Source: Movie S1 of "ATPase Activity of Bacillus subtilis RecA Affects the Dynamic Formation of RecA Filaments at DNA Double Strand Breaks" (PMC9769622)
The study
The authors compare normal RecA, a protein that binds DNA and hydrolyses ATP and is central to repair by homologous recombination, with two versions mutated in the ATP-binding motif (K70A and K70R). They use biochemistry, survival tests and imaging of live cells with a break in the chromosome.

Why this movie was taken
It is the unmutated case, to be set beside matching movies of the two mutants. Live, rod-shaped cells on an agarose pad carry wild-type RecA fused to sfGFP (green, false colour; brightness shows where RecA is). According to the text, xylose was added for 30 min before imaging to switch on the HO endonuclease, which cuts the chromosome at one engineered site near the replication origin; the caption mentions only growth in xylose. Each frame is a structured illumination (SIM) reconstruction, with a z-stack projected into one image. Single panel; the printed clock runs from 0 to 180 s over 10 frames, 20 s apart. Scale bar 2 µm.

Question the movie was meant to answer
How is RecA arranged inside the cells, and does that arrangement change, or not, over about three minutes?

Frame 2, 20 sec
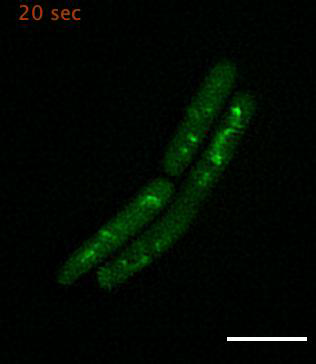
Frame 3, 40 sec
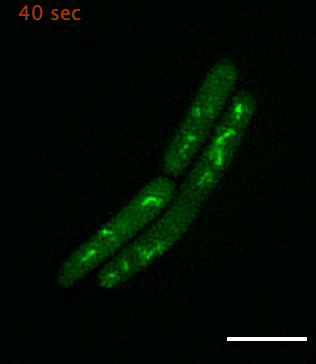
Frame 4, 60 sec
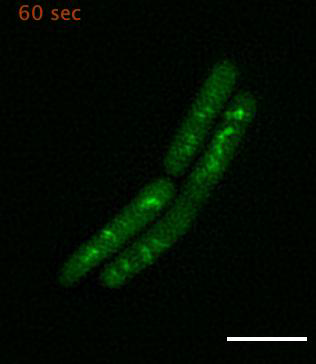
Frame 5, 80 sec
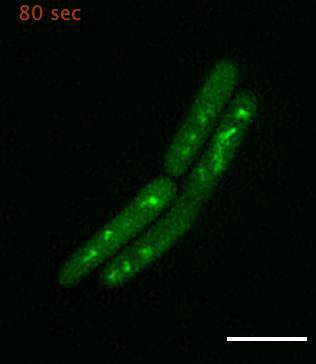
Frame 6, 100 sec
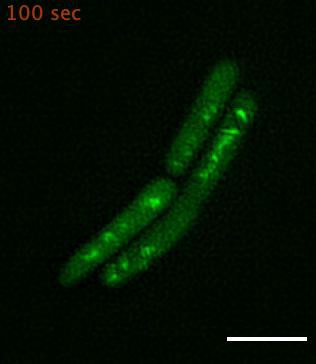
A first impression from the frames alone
The thread's tip may be held at one site, break off as a crosswise bar and pass to the polar assembly. Seen: the pole-facing end of the RecA thread lies at nearly the same place at 40, 60 and 80 s. The crosswise bar at 100-120 s occupies that same site. At 140 s the site has largely emptied, a patch lies closer to the pole, and by 160 s it is continuous with the polar spot as one rod. Inference: the bar may be the thread's own tip, held at one site while the rest moved, then severed and joined to the polar assembly. The notes treat the bar, the gap and the rod as separate events; this sequence links them. Local disassembly and reassembly, or one filament moving in depth, could look the same at 20 s sampling. Stripes affect this site at 20 and 100 s.

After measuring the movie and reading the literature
RecA thread tip holds still, then vanishes
In one wild-type bacterium the end of a thread of the repair protein RecA stayed at one spot for about 100 s and was gone 20 s later, when more RecA signal lay nearer the pole, but tests could not show that the end was cut off or that its material moved there.

RecA builds threads along a cell whose chromosome is broken, and these reshape within tens of seconds. The lead joined three features of one long wild-type cell into one story: a held thread tip, a crosswise bar, and a polar rod that receives it.

The tests that came out against that story come first. If material passed to the pole, a loss here should be matched by a gain next door more often than chance. It was matched in this event, but only in 6 of 41 comparable losses across 12 cells and three movies (15%), and in 15% of 264 mismatched-time controls. If the bar was severed, the gap behind it should stand out; its depth (0.64 of the lower flanking peak) lies within the range of other dips along the same array. The test that would decide, following marked RecA at second intervals in three dimensions, cannot be run on this file.

What is seen is sound. The tip stayed within about 50 nm from 20 to 120 s, about 0.9 µm from the pole; within this half-cell that is unlikely by chance (p = 0.013). Its signal turned from about 45 to 14-20 degrees from crosswise at 100-120 s. Stripes make the 100 s bar doubtful, but the 120 s bar is stripe-free. By 140 s the site had lost three quarters of its excess signal, signal had appeared poleward, and the remaining thread began about 0.6 µm back. At 160 s the polar spot and patch formed one rod. The neighbours did not change, so this is not a refocus.

Losses and gains balance roughly on both sides, which a split with movement predicts. Yet the polar zone emptied at 20-40 s without feeding the site, a polar rod was already present at the start, and the polar spot's own step-to-step changes are as large as its gain. Local loss and independent growth fits about as well. Holding still is also common: 8 of 12 cells have structures held beyond chance, including three of four K70R cells, so no tether is implied.

A looser look-alike appears in 1 of 5 K70A cells: its bright peak drifts poleward from 51 to 35 px and joins a polar strand, without a clean break. None was clear in four K70R cells, too few to say anything about ATPase.

The source already states that threads split and shift and prints this cell unmarked; an earlier B. subtilis study shows a thread separating into polar and outward parts. This is one detailed example of known remodelling, with cause and material transfer untested.

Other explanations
Split with physical shift of the tip piece to the pole: about 40%. For: continuity of position, two-sided balance, second-largest adjacent gain of 41 events (148 of a 227 loss), and the source says threads split and shift. Against: chance-level compensation and ordinary gap depth; polar signal changes by -68 to +41 per step, so its +41 is within its own fluctuation.
Depth change of one filament, or cropping/projection: about 15%. For: manual axial cropping and average projection. Against: both neighbours unchanged.
Reconstruction stripes: make the 100 s bar unreliable; cannot explain 120-160 s, which are stripe-free.
Drift, display gain or bleaching: corrected edges and cytosol normalisation leave the sequence. Background does rise 2 to 13, so absolute amounts are weak.
Special tether at the tip: the hold is beyond chance here, but held edges exceed the null (p<0.05) in 8 of 12 cells, 3 of 4 K70R cells included. Holding is general and does not show a tether.

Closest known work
Nearest opened: PMC9769622 (source), same splitting and shifting; nothing on a held tip, crosswise bar or joining of a polar assembly.
PMC2727465 (opened): GFP-RecA thread in competent B. subtilis, Fig 2C, 'at min 8, two apparently separate structures arise, one close to the cell pole and the other extending away'. Same: separation into polar and outward parts. Differs: DNA uptake, 1 min sampling, no hold or rejoining in passages read.
PMC8443446 (opened): E. coli RecA filaments dynamic over tens of seconds; no such transfer in passages read.
PMC6363387 (opened): E. coli bundles and polar storage structures; relevant to what a polar spot may be.
Not available: Kidane & Graumann 2005, Lesterlin 2014, a Caulobacter RecA paper (ids tried from memory). SIM artefact papers PMC11621023, PMC4648340: search listing only.
Left as new: only the description of one tip holding for six frames and its reorientation before loss.

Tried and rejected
Mass balance as proof of transfer: rejected, 6 of 41 compensated events against 15% of 264 mismatched-time controls. Gains on both sides above 20%: 4 of 41 (10%) against 6%, too few to use. Gap at 120 s as proof of severing: rejected. Special anchor: not supported by the 12-cell comparison. Focus jump: rejected. Fixed 500 nm bins missed the target event, so replaced by sliding windows that find it. Image-axis orientation gave 37 degrees at 100 s because its window included the thread; straightened-axis value used. S2 and S3 first frames were excluded for scaling; S3 size was estimated and its gain varies.

